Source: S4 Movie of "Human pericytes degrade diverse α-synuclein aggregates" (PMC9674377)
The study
The authors grow primary pericytes from human brain tissue, expose them to five structurally different fibrillar forms of α-synuclein (Fibrils, Ribbons, fibrils65, fibrils91, fibrils110), a protein that aggregates in Parkinson's disease, and follow the cells and the α-synuclein over time.

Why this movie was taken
It is one of a set of live recordings, one per fibril type. Here pericytes were treated for 4 h with 100 nM fibrils91 (assembled from full-length human α-synuclein) tagged with the dye ATTO 647, washed, then filmed in an incubator microscope (20x objective, 37°C, 5% CO2). Left panel: transmitted-light view of the cells. Right panel: fluorescence, shown in red, presumably the tagged α-synuclein in the same field. The printed clock runs from 00:00 to 71:40 (h:min); 431 frames, so about 10 min apart (the methods state capture every 5 min). A scale bar is drawn but its length is not given. The donor is not stated.

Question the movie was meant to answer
Where is the labelled α-synuclein relative to the cells, does its distribution or amount change over about three days, and how do the cells behave meanwhile?

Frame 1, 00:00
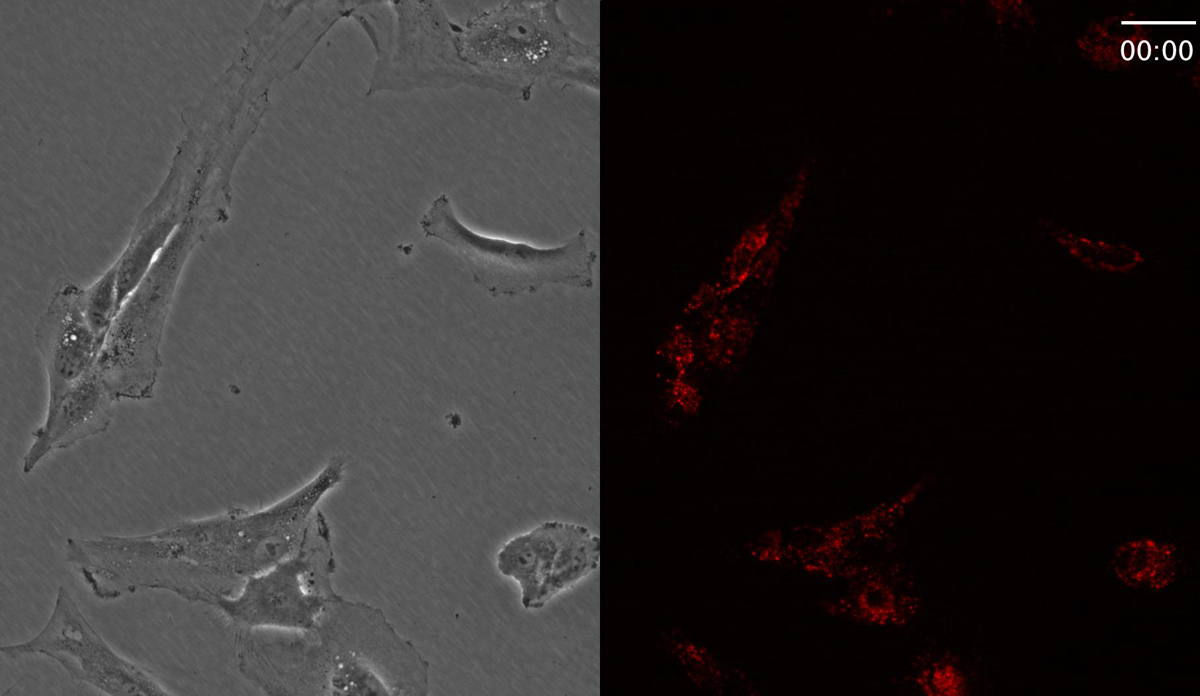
Brain pericytes wrap capillaries in vivo, where they help regulate blood flow and the blood-brain barrier, and they are also active scavengers that take up material by endocytosis. Here, isolated on a flat dish, they spread and crawl as separate cells. Fibrillar α-synuclein is too large to cross membranes freely; in other work human brain pericytes internalised it, held part of it in LAMP-1-positive lysosomes, and broke it down over days by a bafilomycin-sensitive route (PMC9569325). After a 4 h load and a wash, this is in effect a pulse-chase: with no fresh fibrils supplied, the movie asks whether the cells keep, move, break down or pass on what they took up.

At the start, essentially every pericyte in view already carries ATTO 647-fibrils91, as many separate puncta crowded around a darker nucleus; the crescent-shaped cell shows this as a ring. Thin outer lamellae and bare substrate are nearly unlabelled, so the signal is cell-associated and its perinuclear clustering suggests endosomes or lysosomes, though no organelle marker confirms this and some fibrils could still sit on the surface. Most cells look healthy: flat, attached, with broad lamellae and tapered ends. One in the lower group has drawn in its edges and shows dark, clumped material in place of a smooth nucleus, so it may be preparing to divide. The dye reports its own location, so later dimming could mean degradation, dilution by division, export or bleaching.

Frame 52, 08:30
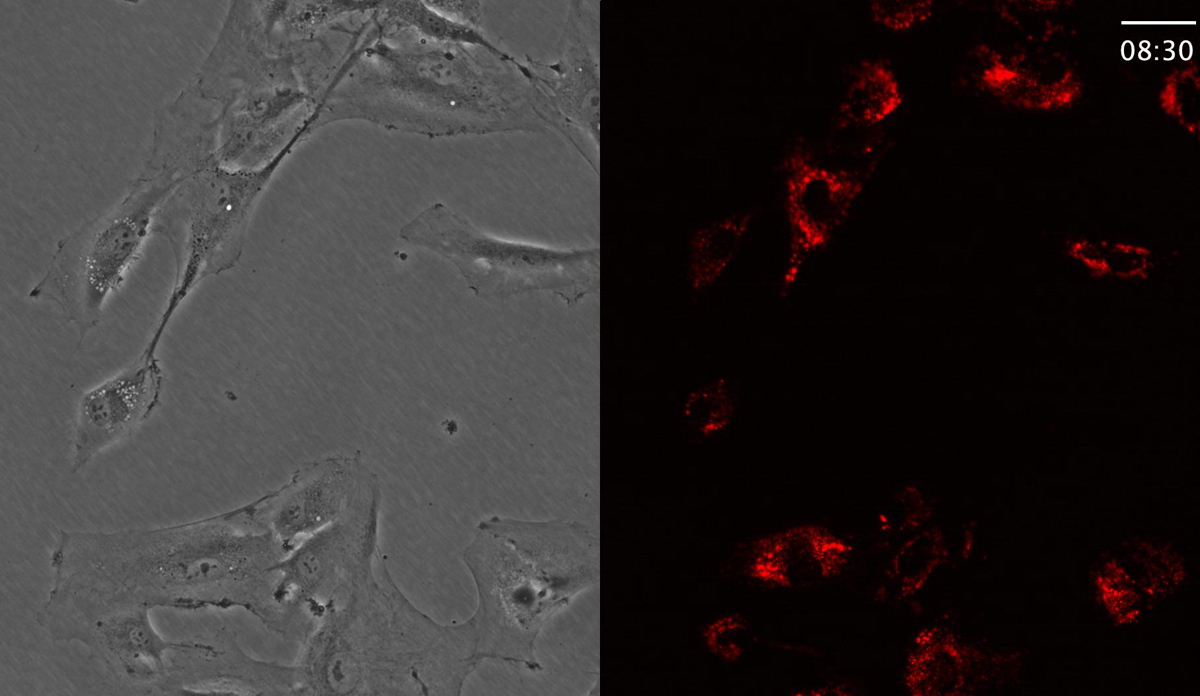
One pericyte of the lower group divides and hands half its α-synuclein to each daughter. It contracts, condensed chromosomes show by 00:30, and two rounded cells sit side by side at 00:40, respreading by about 02:00. The summed ATTO 647-fibrils91 splits almost equally, so division dilutes the load without breaking it down. One daughter slips in beside a sparsely labelled neighbour and stays faint.

In most cells the puncta go from fine and scattered to brighter, coarser clusters beside the nucleus, which fits endosomes moving inward and fusing with lysosomes. Packing cannot be the whole story: summed label in the solitary crescent-shaped pericyte roughly doubles by 08:00. With no fibrils being added, dye unquenching or late capture of settled or surface-bound fibrils is plausible; a focus change is less so, since companion recordings of other fibril forms mostly show an early rise too.

The tight upper cluster breaks up within hours, so the load does not stop migration. One pericyte stretches a long tail toward a departing neighbour, with puncta strung along it at 02:50–04:20, then draws them back toward its nucleus. In other pericyte cultures, bridges formed as cells pull apart sometimes carried α-synuclein particles (PMC5322400); here the neighbour stays dim, so no obvious transfer occurred.

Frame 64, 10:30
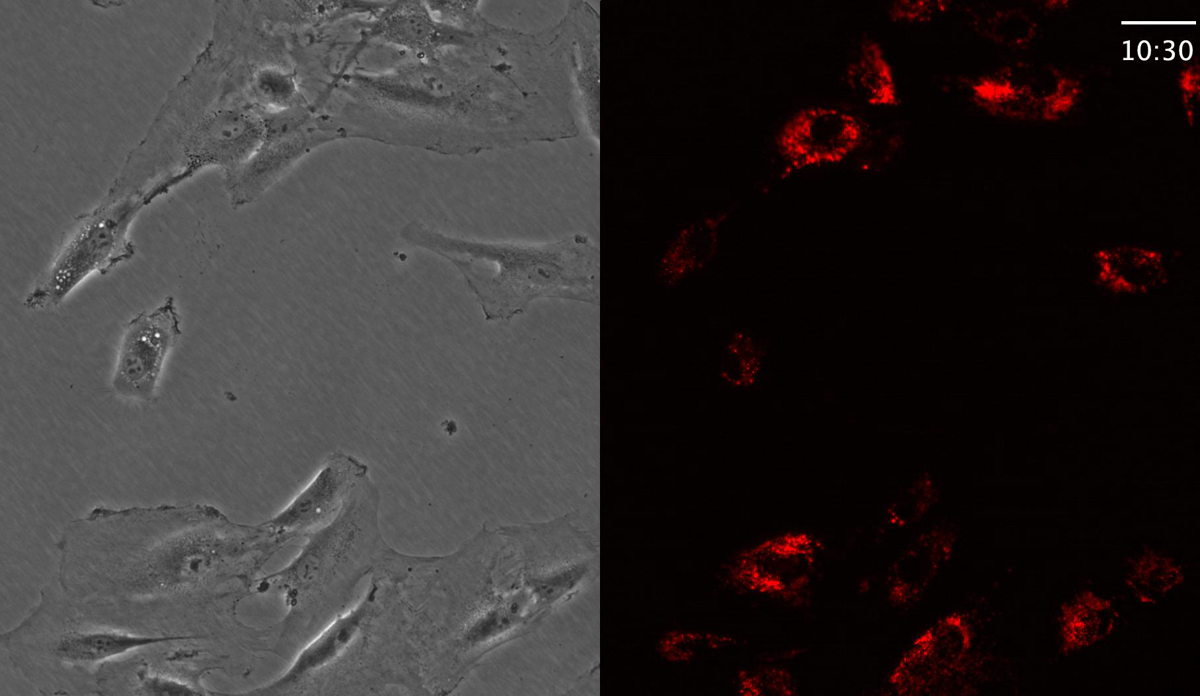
The stretched pericyte is retracting its trailing tail and taking its α-synuclein with it. The tail thins while the dim neighbour moves up toward it, then lets go between about 09:30 and 10:10, probably as adhesions release and actomyosin contracts. ATTO 647-fibrils91 puncta at the tail base draw into a compact perinuclear ring, which fits retention in endolysosomes, though surface label could be carried along too. The released neighbour is no brighter, so over an hour of further contact still gives no sign of transfer.

The same cell then meets the vesicle-rich pericyte on its other side, and a few faint puncta lie along that junction; overlapping processes explain this as well as exchange does. Both dim pericytes contain refractile vesicles, so conspicuous vesicles do not simply mean a heavy fibril load.

At the edge of the lower group, one labelled mass resolves into a brighter and a dimmer cell. The two intensities were already distinct at 08:30 and no mitotic rounding shows, so overlapping cells probably slid apart rather than divided.

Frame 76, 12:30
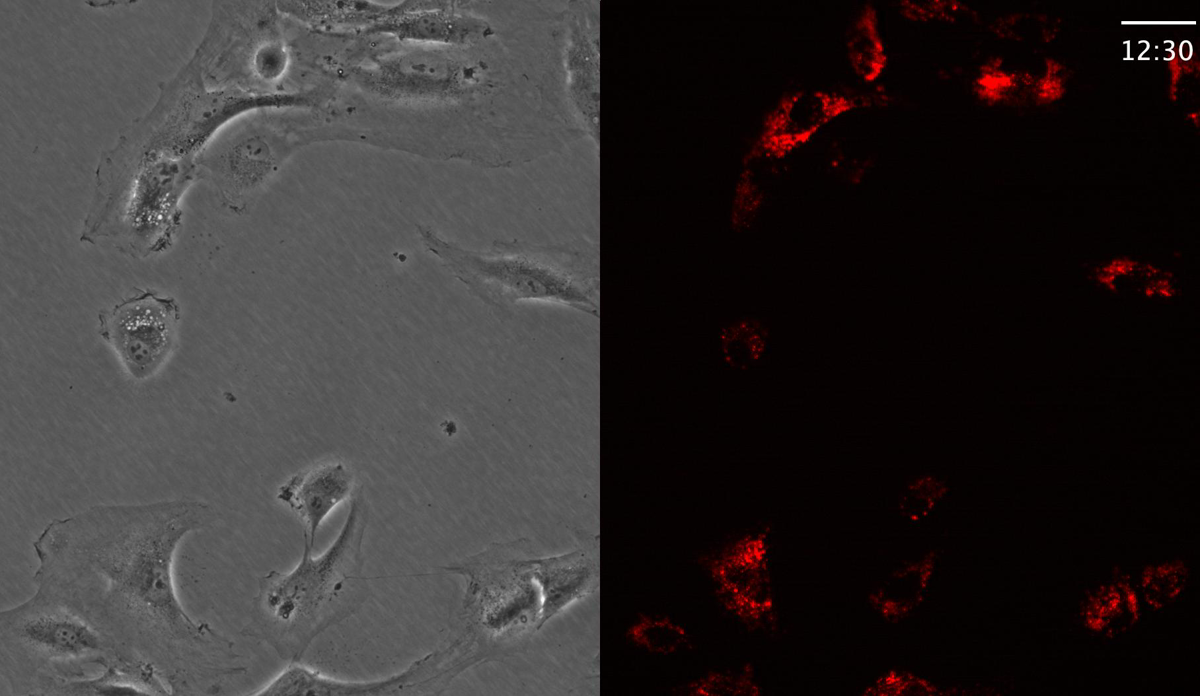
The pericytes keep changing partners while each holds its own α-synuclein load. The vesicle-rich pericyte shortens the process linking it to the heavily loaded cell and pulls up beside it. From about 11:30 the loaded cell stretches into a curved spindle, and its ATTO 647-fibrils91 ring elongates with it around a still unlabelled nucleus. The cargo probably moves with the remodelling cytoskeleton. Their bodies now abut, yet labelling stays strong in one and weak in the other, so two more hours of contact show no bulk transfer; exchange of a few puncta would go unseen. The isolated dim cell still ruffles its edge.

In the lower group, the large pericyte remains joined to a sparsely labelled pair by a thin strand until about 11:30. The strand is gone by 11:50, and the cell then shows a smooth concave edge, typical of cortical tension between remaining adhesions. The pair also separates to a thin tether. One of the two is a daughter of the division seen in the first hour and the other an older neighbour, so they are parting after contact rather than dividing now. Division can account for part of the daughter's low label, but not for its neighbour's.

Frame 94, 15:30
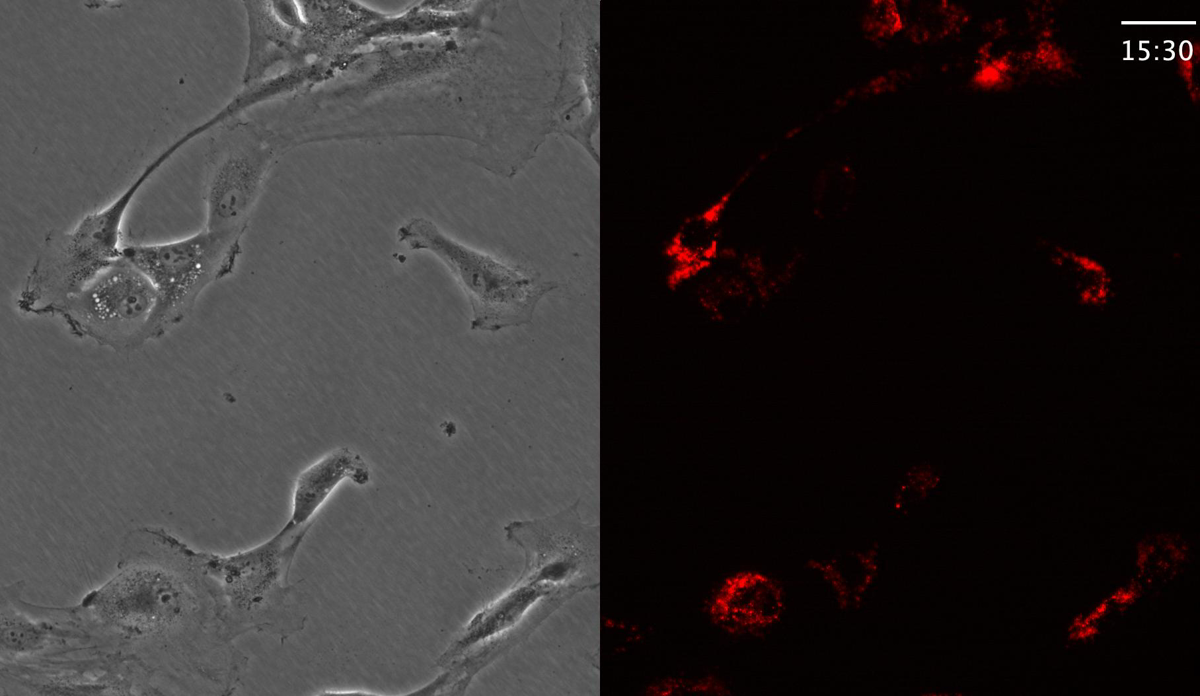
The heavily loaded pericyte is crawling away from the upper group and drawing out a thin tail behind it. Most of its ATTO 647-fibrils91 travels with the nucleus, packed toward the leading side by 15:30. Sparse puncta still dot the tail, with a fainter patch near its far end. As the tail narrows, vesicles are probably carried toward the body or stranded in it. Unlike the earlier tail, this one has not been cleared, so it could leave cargo behind if it breaks.

The isolated dim cell meets the vesicle-rich pericyte around 14:00, and by 15:30 both press against the loaded cell. Both stay dim, so contact again shows no bulk transfer.

In the lower group, the large pericyte extends a process to the separated pair at about 14:00, loses its concave edge, and its puncta round into a perinuclear ring. Its new partner remains weakly labelled. Cargo layout therefore follows cell shape, while the differences in load between cells persist.

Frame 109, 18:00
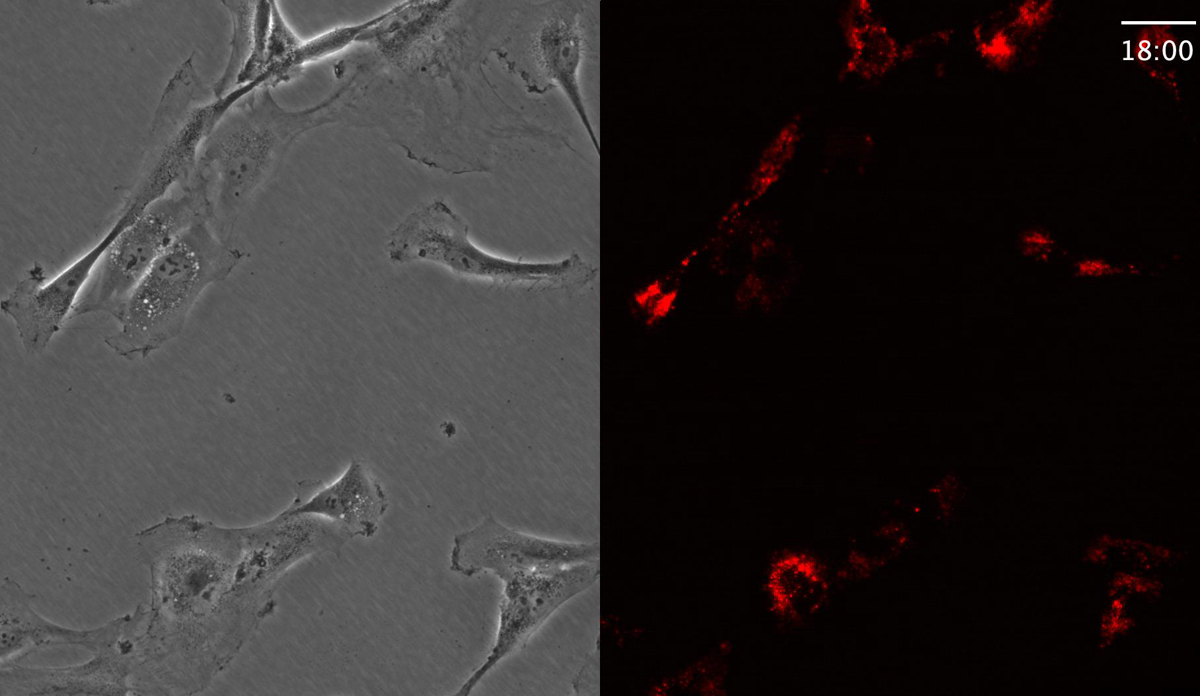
The heavily loaded pericyte now carries its α-synuclein in two stores at opposite ends of one long body. The patch of ATTO 647-fibrils91 far up its tail advances steadily from 16:20, and by 18:00 fills a granular, spindle-shaped region with its own side lamella. A follower cell could look like this, but the only nucleus visible along the strand lies just behind the compact leading mass, so the rear region is more likely the same cell's own cytoplasm flowing forward as the tail widens. Without a membrane marker this stays an inference. Sparse puncta lie between the two stores. The adjoining vesicle-rich cells, now side by side along this strand, stay dim, so prolonged contact still gives no visible bulk transfer.

The solitary pericyte narrows and spreads a new lamella at its formerly thin end. Its puncta part into two clusters from about 16:40, probably at opposite sides of the nucleus; no rounding or second body suggests division.

In the lower group, the large pericyte closes up against the weakly labelled pair, but its strong perinuclear load stays its own.

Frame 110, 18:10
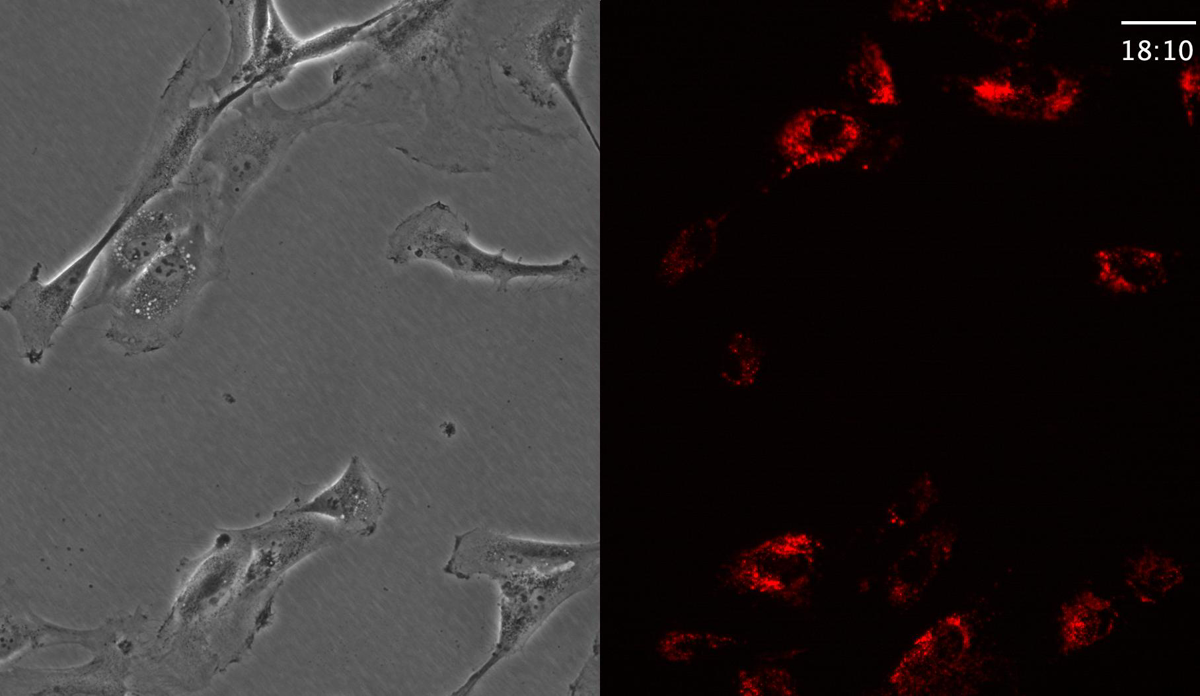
The large pericyte of the lower group has abruptly pulled in its lamella along one free side and now has a narrow, spindle-shaped body beside its weakly labelled partner, with a thin lamella still spread on the opposite side. Its attachment to the partner persists, so it probably lost adhesions on one side and contracted through actomyosin rather than detaching or dying. The other pericytes barely change: the leading cell keeps its tail, and the vesicle-rich pair stays pressed together, trimming its outer edge.

The ATTO 647-fibrils91 pattern cannot be assigned to these cells. Complete perinuclear rings appear where there was a slender spindle, labelled masses lie over bare substrate, and the leading cell's own body appears unlabelled. The fluorescence image is a repeat of the one shown at 10:30, when the cells stood elsewhere. Reading this as release, transfer or redistribution would be wrong. Earlier conclusions about retention stand, but α-synuclein cannot be followed by cell at this time point.

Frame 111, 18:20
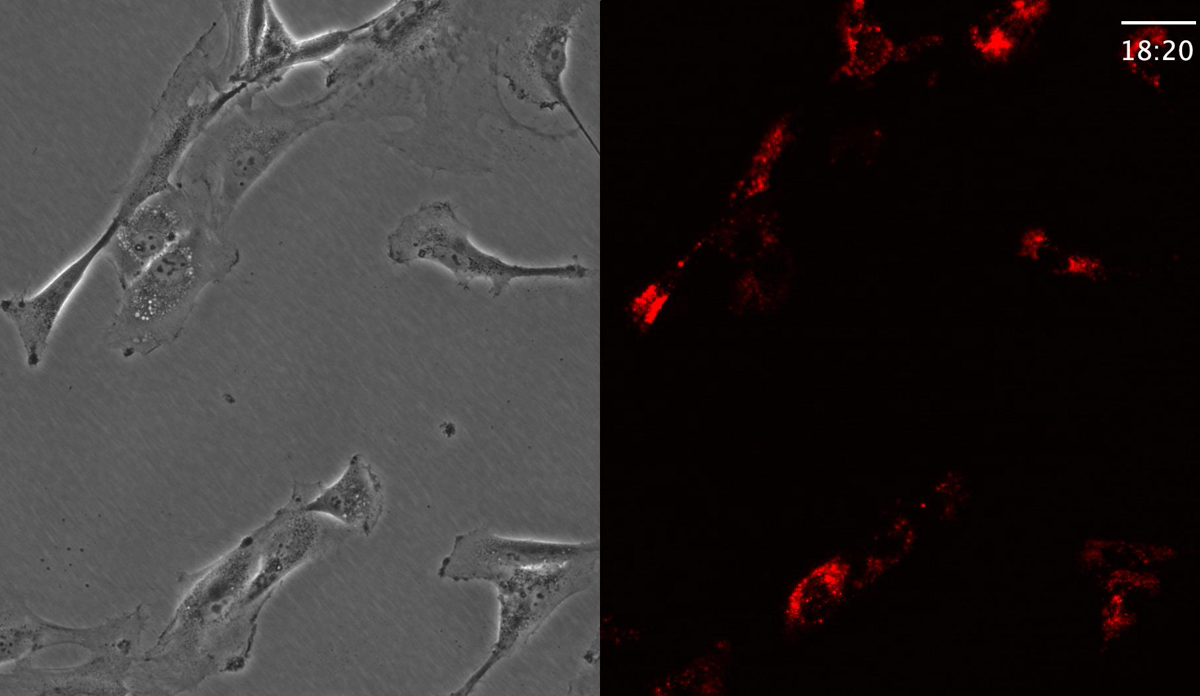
The pericytes have kept their own α-synuclein loads through the last interval, and the ATTO 647-fibrils91 signal again lies over the cells that carry it. The leading end of the heavily loaded cell holds its compact bright mass, with a few puncta along the strand and the granular rear store behind. The two vesicle-rich cells remain dim and the solitary pericyte still has two clusters. This return to the 18:00 arrangement, while the bodies barely moved, confirms that the 18:10 fluorescence was a misplaced image rather than a burst of cargo movement.

In the lower group, the pericyte that pulled in its lamella now shows its bright label as an elongated ring around the nucleus, while its partners contain only sparse puncta. Contraction therefore reshaped the perinuclear store without visibly shedding or sharing it, as expected if most cargo sits in endolysosomes, although small exchanges would be missed. The leading end also withdraws a small side protrusion, probably ordinary edge remodelling.

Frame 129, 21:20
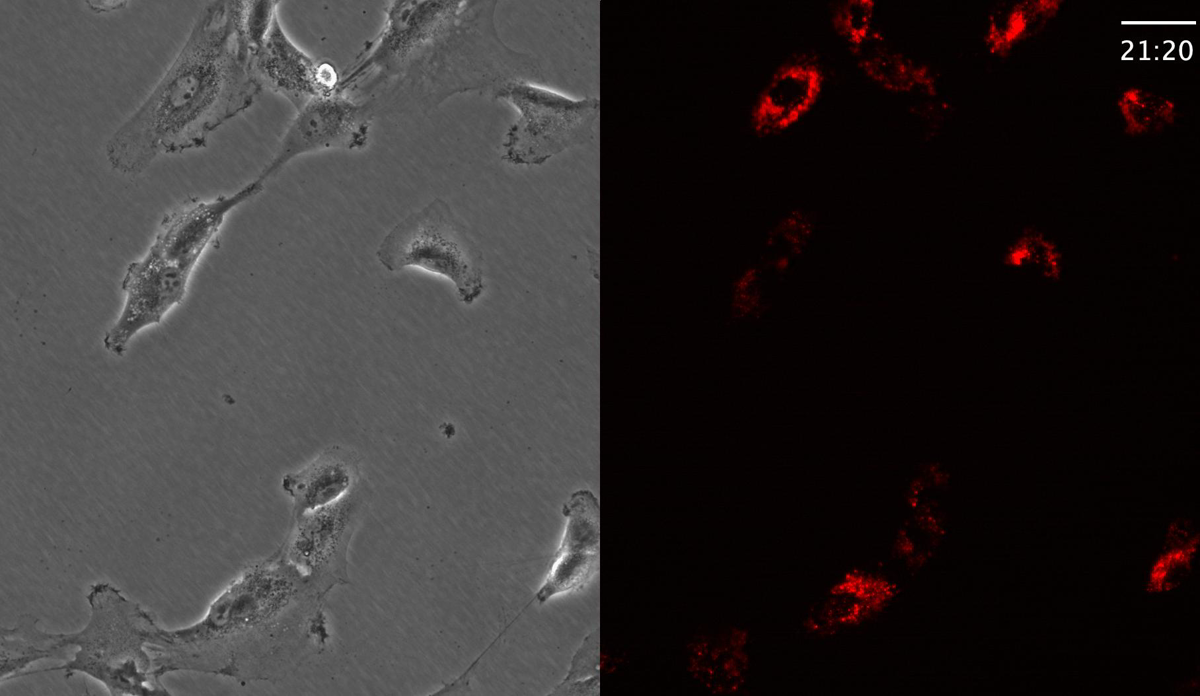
The heavily loaded pericyte reverses course and gathers its two α-synuclein stores into one. From 18:40 its leading end lets go and recoils, leaving fine retraction fibres on the dish; its nucleus slides back toward the rear store, and by 21:20 ATTO 647-fibrils91 forms a ring around that single nucleus. This supports one long cell with split cargo.

The vesicle-rich pair stretches apart and re-packs. Its contact with the loaded cell thins to a thread by 20:40 and is then lost, but it keeps a thin link to a third dim neighbour. The pair leaves that long contact still dim, again with no sign of bulk transfer.

Next to that third neighbour, a narrow, nearly unlabelled cell or cell part blebs violently at 20:50 and within 10–20 min collapses into a small phase-bright ball. The speed and blebbing suggest death rather than mitosis, with little α-synuclein involved.

The solitary pericyte retracts its thin process early, and its two clusters close into one ring, then cap one side of the nucleus, which supports cargo split around one nucleus rather than division. In the lower group, the loaded pericyte's ring loosens into scattered puncta as it respreads; near the field edge, two adjacent labelled cells, each with its own nucleus, contract together from about 20:50.

